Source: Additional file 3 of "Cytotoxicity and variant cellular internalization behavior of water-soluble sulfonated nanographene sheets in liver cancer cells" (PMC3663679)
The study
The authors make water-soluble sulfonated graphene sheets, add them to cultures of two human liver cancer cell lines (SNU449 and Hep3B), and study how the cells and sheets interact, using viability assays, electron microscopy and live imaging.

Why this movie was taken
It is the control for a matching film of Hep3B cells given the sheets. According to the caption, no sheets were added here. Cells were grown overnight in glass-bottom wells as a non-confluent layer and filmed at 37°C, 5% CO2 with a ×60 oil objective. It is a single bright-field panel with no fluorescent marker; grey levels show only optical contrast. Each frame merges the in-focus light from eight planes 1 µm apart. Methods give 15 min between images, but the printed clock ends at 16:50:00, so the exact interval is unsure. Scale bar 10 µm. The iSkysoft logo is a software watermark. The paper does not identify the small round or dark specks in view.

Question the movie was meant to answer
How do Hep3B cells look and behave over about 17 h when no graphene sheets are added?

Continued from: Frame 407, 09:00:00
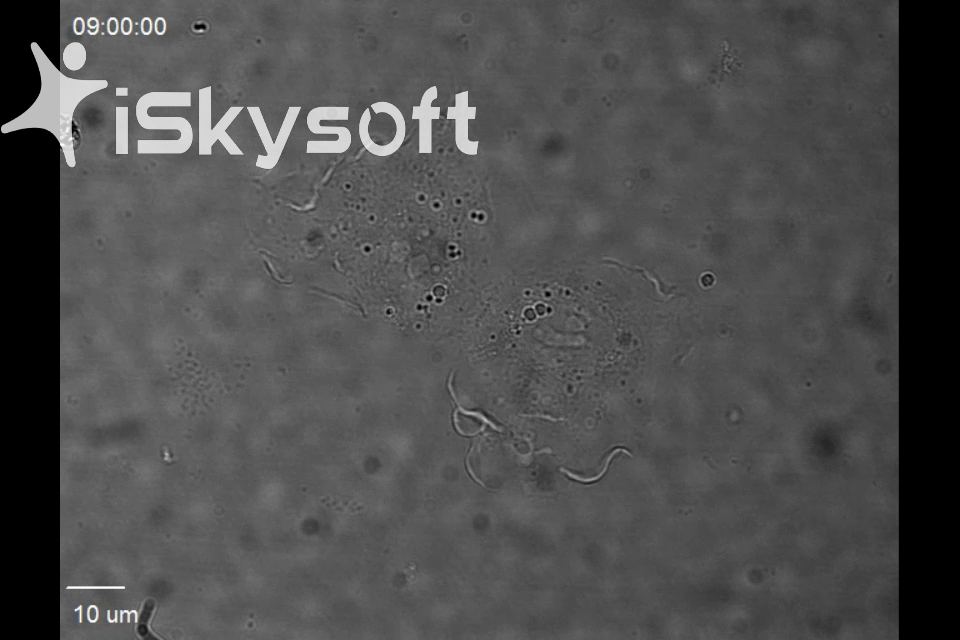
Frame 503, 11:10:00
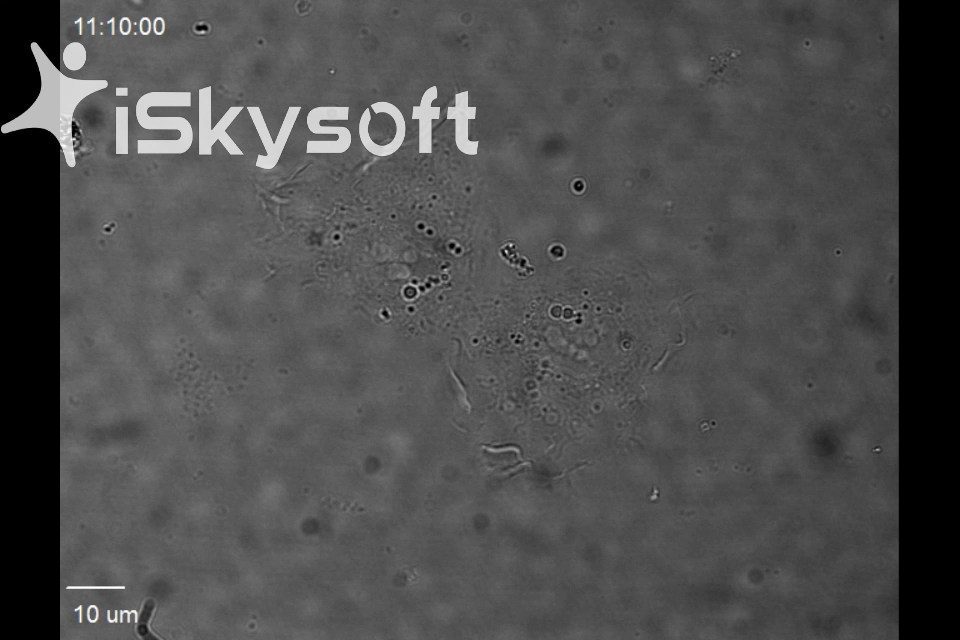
The two cells are shifting their contents apart, a modest drift that ruffling had not produced before. The neighbour's nucleoli move about 3 µm and its largest droplet about 5 µm away from the clearest cell; that cell's paired droplets go about 5 µm the other way, its nucleoli only about 2 µm. Probably each nucleus and its organelles are being repositioned by actomyosin or microtubule forces. This is not yet clear migration, because the margins still overturn without a lasting front.

The clearest cell rebuilds a long ruffled lower arc by 9:40, switches to several folds toward the neighbour's side by 10:20, then a strong ridge at 10:40. At 11:00 its lower corner curls into an open crescent about 13 µm wide, which has shrunk to short folds by 11:10. A 5 µm ring behind the 10:40 ridge is gone by 10:50, so uptake remains unproven there. Its nucleoli again look separate.

In the neighbour, the bent upper fold curls at its tip by 9:10, and a smooth round body about 3 µm wide appears beside the curl. One or two such bodies remain nearby until 9:50, longer than most ruffles last, so they are good candidates for macropinosomes, though closure was not captured.

The neighbour gathers small droplets into a curved row beside its nucleus, perhaps along microtubules. A round particle has stayed beside the cells since 10:00, and a granular clump has arrived; neither is visibly engulfed.

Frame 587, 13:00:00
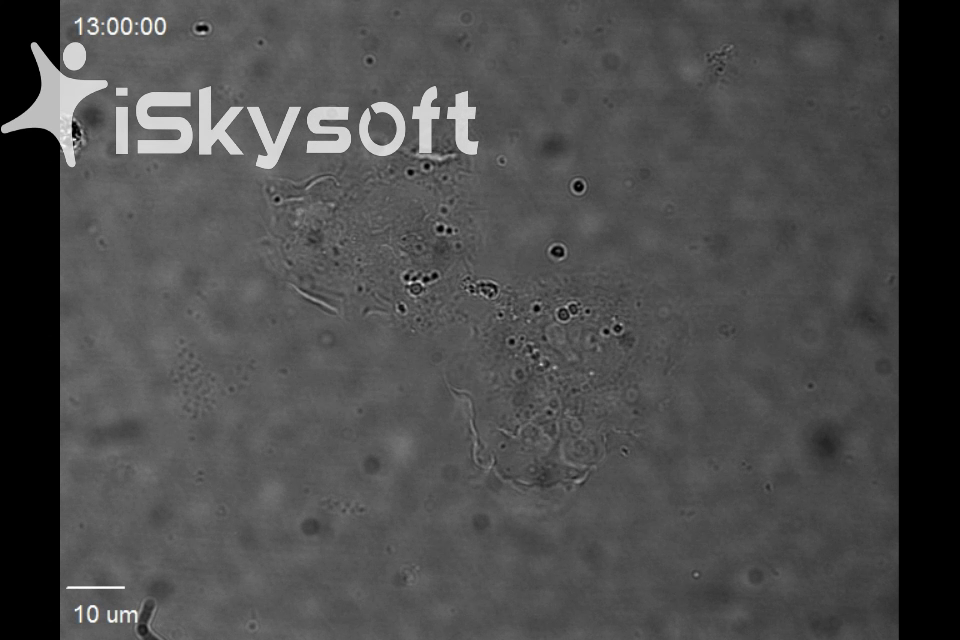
The clearest cell closes its lower ruffles into large rings but still forms no lasting front. Its lower corner nearest the neighbour curls into a C-shaped fold by 11:40, the bottom becomes scalloped at 12:00, and a ring about 9 µm wide stands there at 12:20. The ring is gone by 12:30. That suits a circular ruffle; the rounded outlines in the lower cytoplasm at 13:00 could be macropinosomes or overlapping folds. A 13 µm outer ridge at 12:40 vanishes by 12:50, when the opposite flank, below the neighbour, raises a thick fold about 19 µm long. Protrusion has crossed the cell within one step, as if the two sides compete for actin or for its activators, though independent bursts fit too.

The earlier drift apart stalls: the large droplets in both cells move only about 1 µm, arguing against sustained migration. The neighbour keeps refolding its outer corner, while small droplets spread toward its upper margin, probably by microtubule transport.

The granular clump moves about 7 µm to the gap between the cells by 11:20, then stays there, turning and changing shape. A second granular string lies beside it at 12:20 and is gone by 12:30, so the clump is held more firmly than passing debris. It has probably stuck to a cell surface, perhaps pulled by cortical flow; engulfment is not shown.

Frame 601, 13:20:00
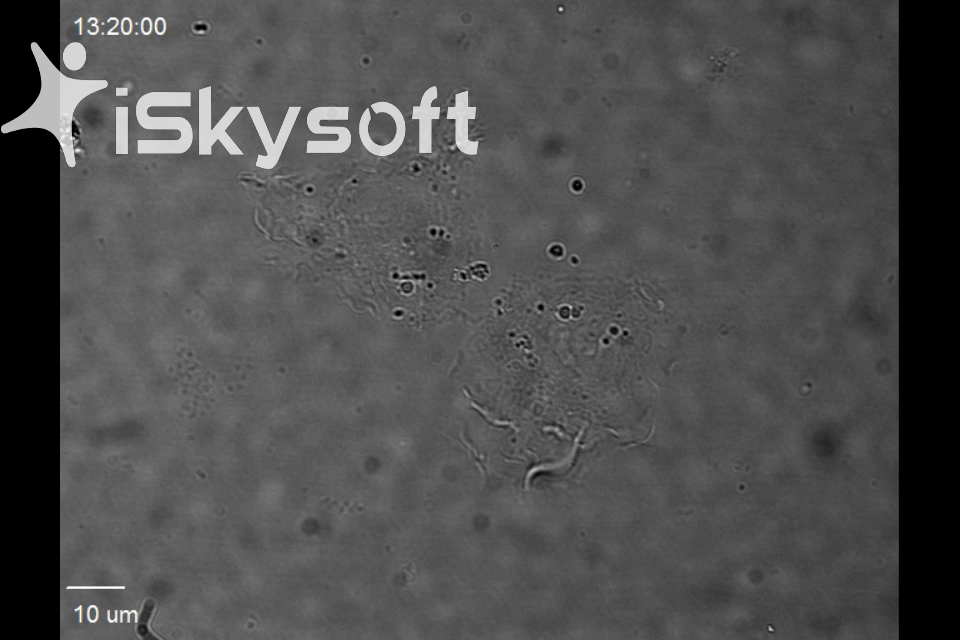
Both cells turn over nearly all their large ruffles within 20 minutes while their bodies stay put. The neighbour loses its 10 µm lower ridge by 13:10 and closes a ring about 8 µm wide at its outer corner, which is gone by 13:20. That matches a circular dorsal ruffle, but no large vacuole is left to show uptake. The corner ends about 4 µm farther out as a thin sheet, so protrusion there has gained ground for now.

In the clearest cell, the long edge fold facing the neighbour's side gives way to folds several micrometres inward, with faint edge lines outside, consistent with retrograde flow carrying ruffles back over the lamella. A thick, S-shaped ruffle about 15 µm long then rises at the bottom by 13:20. The rounded outlines of 13:00 are no longer recognisable, favouring overlapping folds over lasting macropinosomes.

The neighbour's small droplets bunch around its largest one, then line up again, probably through local transport. The granular clump turns and shifts about 3 µm, still without evident engulfment.

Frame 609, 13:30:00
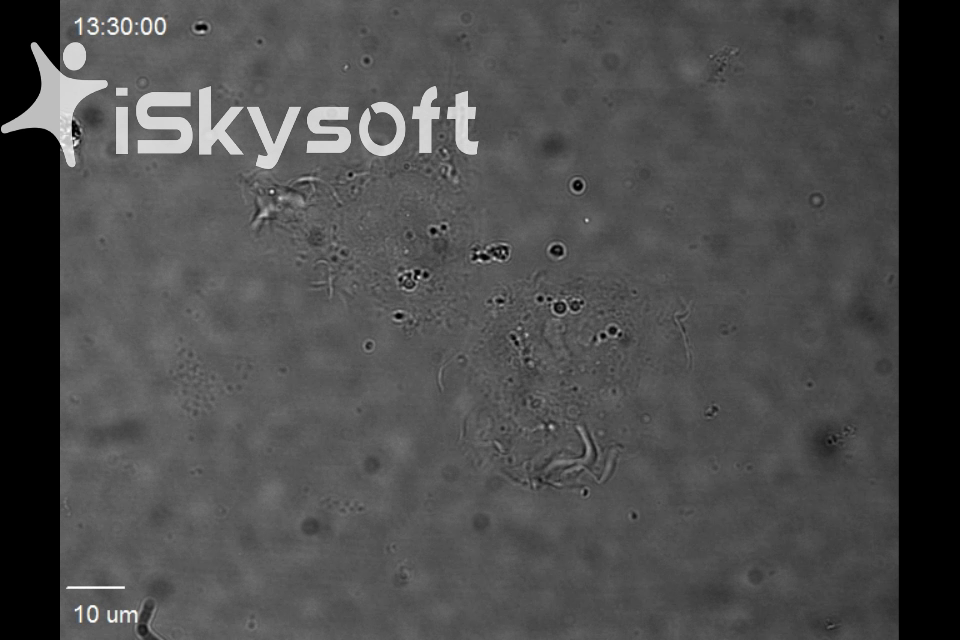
Both cells redirect protrusion to new stretches of margin, and the neighbour's recent gain at its outer corner begins to fold. The thin sheet there crumples into a thick ruffle about 9 µm across with a curved fold behind it, probably because it adhered weakly and was pulled back by retrograde flow. The neighbour's wavy lower folds flatten, and a small branched one rises nearby.

The clearest cell loses its long fold facing the neighbour's side and raises thin arcs on both flanks, each about 2–3 µm beyond the faint edge lines seen before. Its S-shaped bottom ruffle becomes a hooked, forked fold with another beside it. Branched actin is probably pushing outward on opposite sides at once, which widens the cell without giving it a direction.

The neighbour's small droplets bunch around its largest again; the clearest cell's pair stays unfused. The granular clump lengthens and shifts about 4 µm away from the neighbour's interior, so engulfment still has no support.

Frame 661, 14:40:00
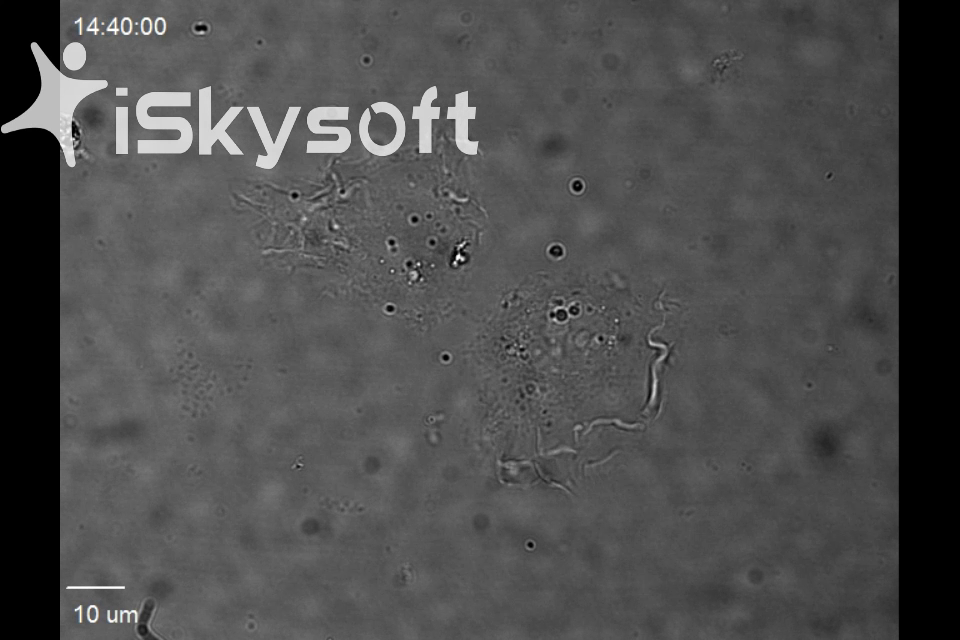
The neighbour has probably captured the granular clump on its surface and drawn it over its own cytoplasm. Its edge raises a fold that reaches the clump at 13:40, and a curved fold lies outside it by 13:50. By 14:00 the clump has moved about 8 µm inward and become more compact, then it drifts back 2–3 µm. Objects bound to a lamellipodial surface are known to ride retrograde actin flow toward the nucleus (PMC5299216), which fits; internalisation is possible, but bright-field cannot separate a particle inside from one on top.

The neighbour's outer corner flattens, then builds a broad network of branched ruffles. Its small droplets disperse around the largest.

The clearest cell does not keep the widening suggested at 13:30. Folds cycle around both flanks, and by 14:40 a continuous ridge runs along its outer side and bends inward below. The lower folds toward the neighbour's side shift about 8 µm inward after 14:30, probably by retraction. Its paired droplets move only about 1 µm, so the cell body still does not migrate.

From 14:20 a thin, straight strand about 5 µm long spans the smooth gap between the two cells. It could be a retraction fibre left where their edges had touched, or a filopodium-like bridge.

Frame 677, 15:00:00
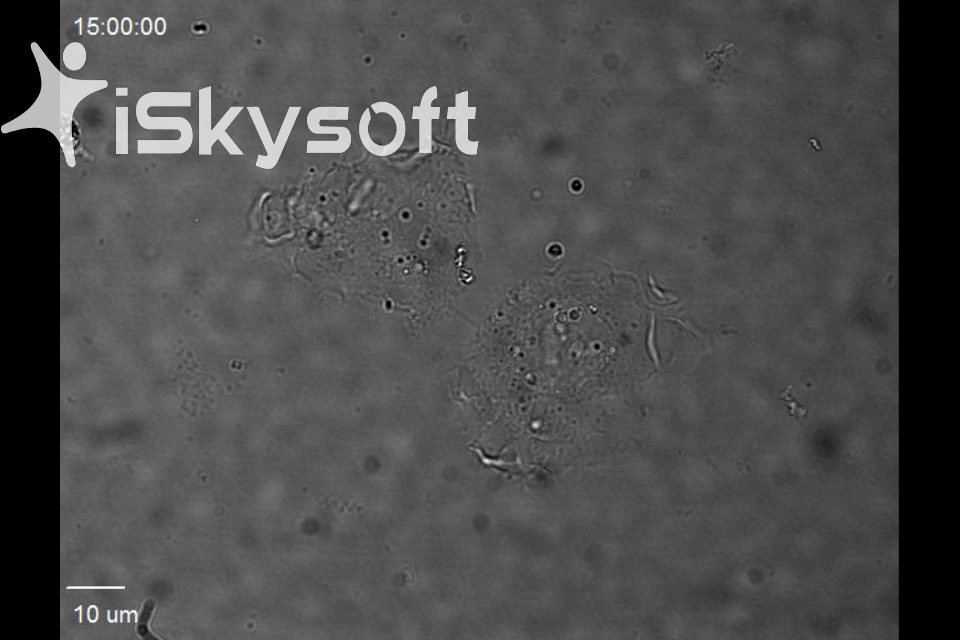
Both cells again dismantle their largest ruffles and rebuild them elsewhere while their bodies stay put. The neighbour gathers its branched outer-corner network into one thick ridge, over 10 µm long, by 14:50, then replaces it with a curled, partly closed fold about 8 µm across at 15:00. Retrograde flow may have swept the branches together before a new burst of actin assembly.

The clearest cell loses its long outer ridge by 14:50, then raises two short folds there, with thin edge lines several micrometres outside them. Its corner nearest the neighbour also folds about 4 µm farther out, so opposite sides are probably spreading at once.

The granular clump opens into a string, then two joined lumps, its lower end shifting toward the clearest cell. This loosening weakens the case for tight internalisation and fits surface attachment. The thin strand between the cells is still there at 14:50 and 15:00, in the same place and direction, which favours a lasting tether over a brief protrusion. The paired droplets remain unfused.

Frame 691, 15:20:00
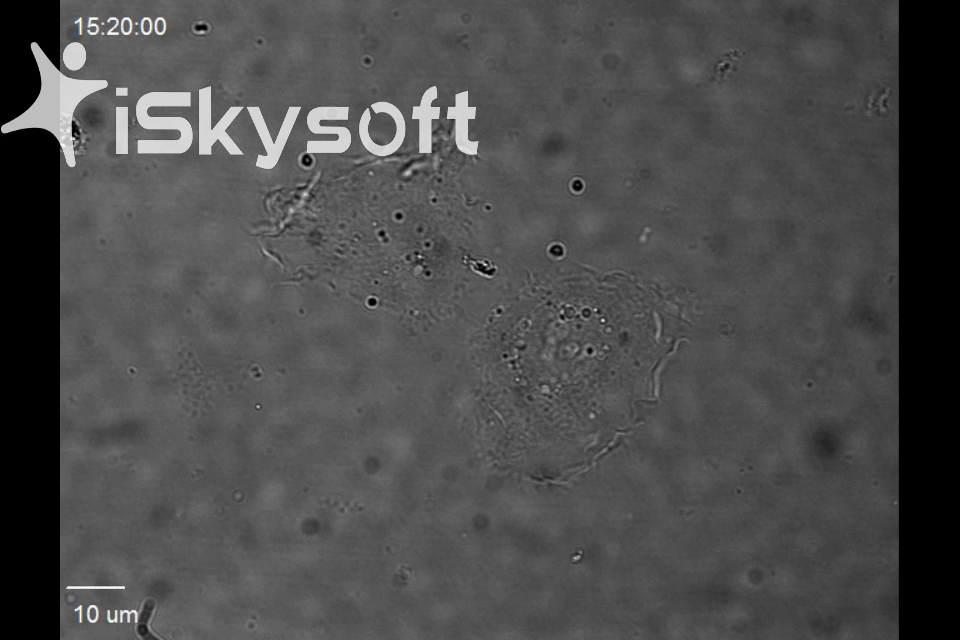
The clearest cell has resolved its scattered bursts into a thin, scalloped rim along much of its lower and outer margin, giving it a more even outline. A thick fold still stood at the bottom at 15:10, beside a new bright fold on the lower outer side; both are gone by 15:20. Branched actin is probably assembling along a longer stretch of edge while the taller ruffles collapse. Its edge nearest the neighbour has faded and probably drawn in by about 3 µm, undoing some of the spreading there. Its paired droplets shift outward by only 1–2 µm and small droplets ring the nucleus, so the cell body has not clearly migrated.

The neighbour opens its curled outer fold, then crumples it into a long oblique ridge. A tall fold at its upper corner nearest bare glass appears at 15:10 and collapses within one step.

The granular clump tightens into a rod and moves about 3 µm toward the gap between the cells, further favouring surface attachment over engulfment. The strand between the cells is distinct at 15:10 and only faint at 15:20, so it may have thinned or left focus; it cannot be called broken.

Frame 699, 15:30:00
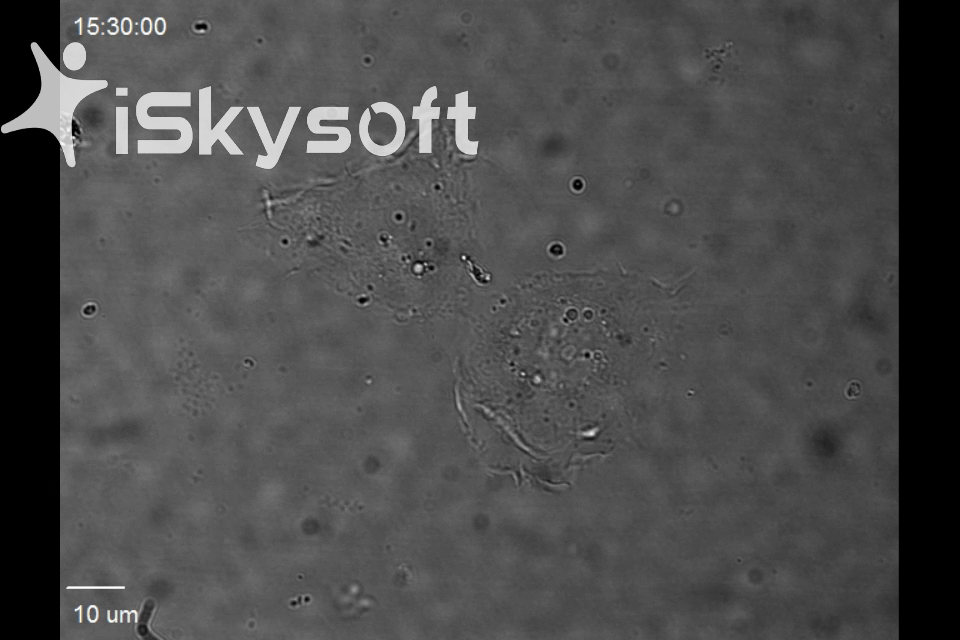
The clearest cell has swung its protrusion from the outer side to the flank below the neighbour, so the even rim at 15:20 was another transient state. Its outer folds have collapsed, leaving that margin faint and only a thin V-shaped fold above. On the opposite flank a new edge fold stands about 3 µm beyond the former margin, with a ridge about 14 µm long several micrometres inside it. Branched actin probably pushed out a fresh sheet there while an earlier ruffle was swept rearward. A bright body about 3 µm long near the bottom may be a tight fold; uptake is unproven. The paired droplets and nucleoli barely move, so this is a change of edge activity, not migration.

The neighbour replaces its oblique outer ridge with a short upright fold and a long, straight ridge along its upper margin, perhaps an edge held taut by actomyosin tension.

The granular clump pivots about 20° around its inner end, fitting tethering at the surface rather than engulfment.

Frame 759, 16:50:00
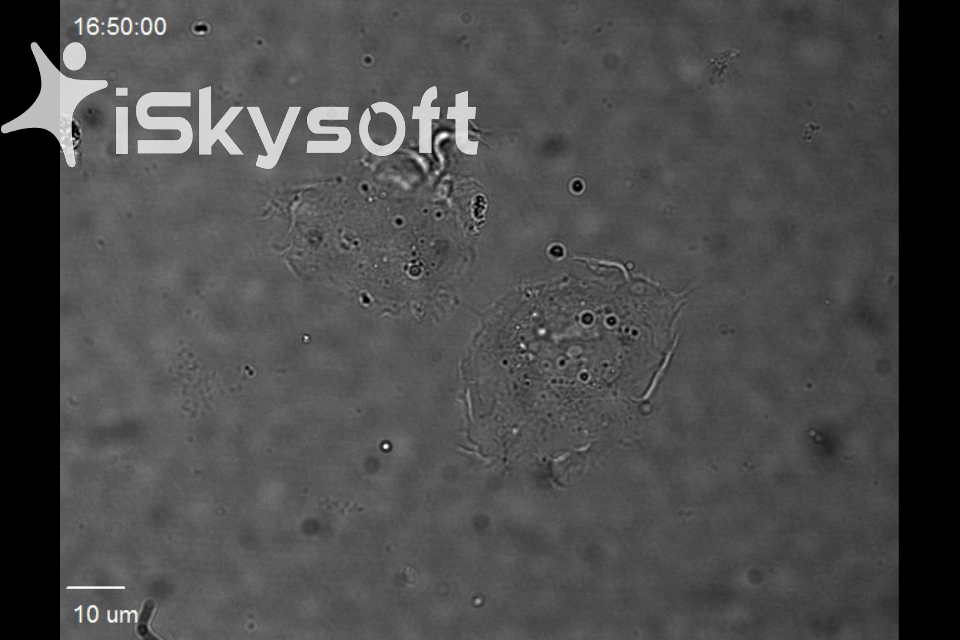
Both Hep3B cells finish the film much as they began, attached, interphase-like and ruffling without a lasting front. The clearest cell's flank ridge is gone by 15:40, replaced by a thick fold on the lower outer side. A branched ruffle fills the lower corner nearer the neighbour at 16:10 and is largely dismantled by 16:20. By 16:50 folds ring several sides, with a ridge about 13 µm long on the outer margin. Its two large droplets touch, then separate without fusing, shifting 3–4 µm outward while the nucleoli barely move.

The neighbour's outer corner folds inward, while its upper margin crumples at 15:40 and again by 16:30, then raises very thick ruffles by 16:50, probably a strong local actin burst. A straight strand stands out between the two cells from 16:30 to 16:50, where one was seen before, about 7 µm long at 16:30. The two cells are therefore probably tethered by a retraction fibre or thin bridge.

The granular clump travels about 10 µm along the neighbour's side toward those ruffles and ends as a compact oval inside a curved margin. Surface transport fits, but engulfment is again possible. Holding a particle in this way is therefore not, by itself, a sign of graphene treatment. Over about 17 h, neither cell visibly divides or dies.

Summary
Hep3B cells probably renew their margins through branched actin assembly, retrograde flow and weak adhesion: thin sheets advance, lift into ruffles and collapse. Two neighbouring cells did this throughout, beginning with one conspicuous outer fold at 0:00. The clearest cell's lower margin first folded strongly at 0:20 and favoured that side from 5:20 to 7:20, and at 8:50 both cells ruffled along long stretches, which broke up by 9:00. Rings 7–9 µm wide at 12:20 and 13:10 were each gone at the next 10-min step. At 13:30 the clearest cell protruded on both flanks; at 16:50 folds ringed several of its sides while the neighbour raised very thick ruffles.

No front lasted. The clearest cell stayed about 40 µm across, and its nucleoli ended only a few micrometres from their 4:30 position, although its large droplets travelled farther. A thin strand spanned the gap between the cells from 14:20 and was clear again at 16:50, probably a tether left by their contact. From about 11:20 a granular clump stayed with the pair, and the neighbour probably held it at its surface. The faint granular patch away from the pair never moved and kept nearly the same grain pattern after the first hours, so it is more likely residue than a third cell.

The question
The movie answers partly. Without added sheets, these Hep3B cells stay attached and spread, keep interphase-like nucleoli, ruffle continually and move droplets, but hardly migrate. The frames at 0:00, 4:30, 8:50, 13:30 and 16:50 show this; the 10-min steps at 8:40–9:00 and 13:00–13:20 show how fast ruffles turn over. Neither cell visibly divides, blebs or dies. In the matching film with sheets, dark aggregates lie among droplets in one cell, and by 16:50 cells have contracted and drawn out long tethers, which this pair does not do. That field was more crowded and partly rounded from the start, so one field each cannot assign the difference to the sheets. Only two cells can be followed here, so rates of division, death or migration remain unknown. Faint margins, the logo over the neighbour's upper side, the uncertain frame interval and a focus change limit measurements; droplets in both cells turn from bright to dark at about 5:00–6:10. Particle contact alone cannot be read as a graphene effect, since a clump is held here too.

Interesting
The large rings, notably at 12:20 and 13:10, could be circular ruffles that gulp fluid, a possible entry route for sheets. Hep3B cells make such ruffles after EGF or insulin (PMC9264614). The best uptake candidate is in the neighbour: round bodies about 3 µm wide beside a curled fold from 9:10 to 9:50. I am fairly confident in the ruffles but not in uptake. Fluorescent 70 kDa dextran with an actin reporter, with and without the macropinocytosis inhibitor EIPA, would test it.

The neighbour appears to carry the granular clump from the gap over its cytoplasm by 14:00, then along its side to an oval inside a curved margin at 16:50. Actin flow carries surface-bound beads in fibroblasts (PMC5299216). I am moderately sure of attachment, unsure of engulfment. Tagged beads, an outside-only quench and actin inhibition would separate these.

The clearest cell's paired droplets move about 15 µm around the nucleus between 4:30 and 16:50, from the side facing the neighbour to the outer side, while the nucleoli shift only about 3 µm. They can be followed at 10-min steps without fusing. Microtubule transport or centrosome repositioning could do this. I am fairly sure of the movement but not of the cause. A lipid dye, a centrosome marker and nocodazole would help.

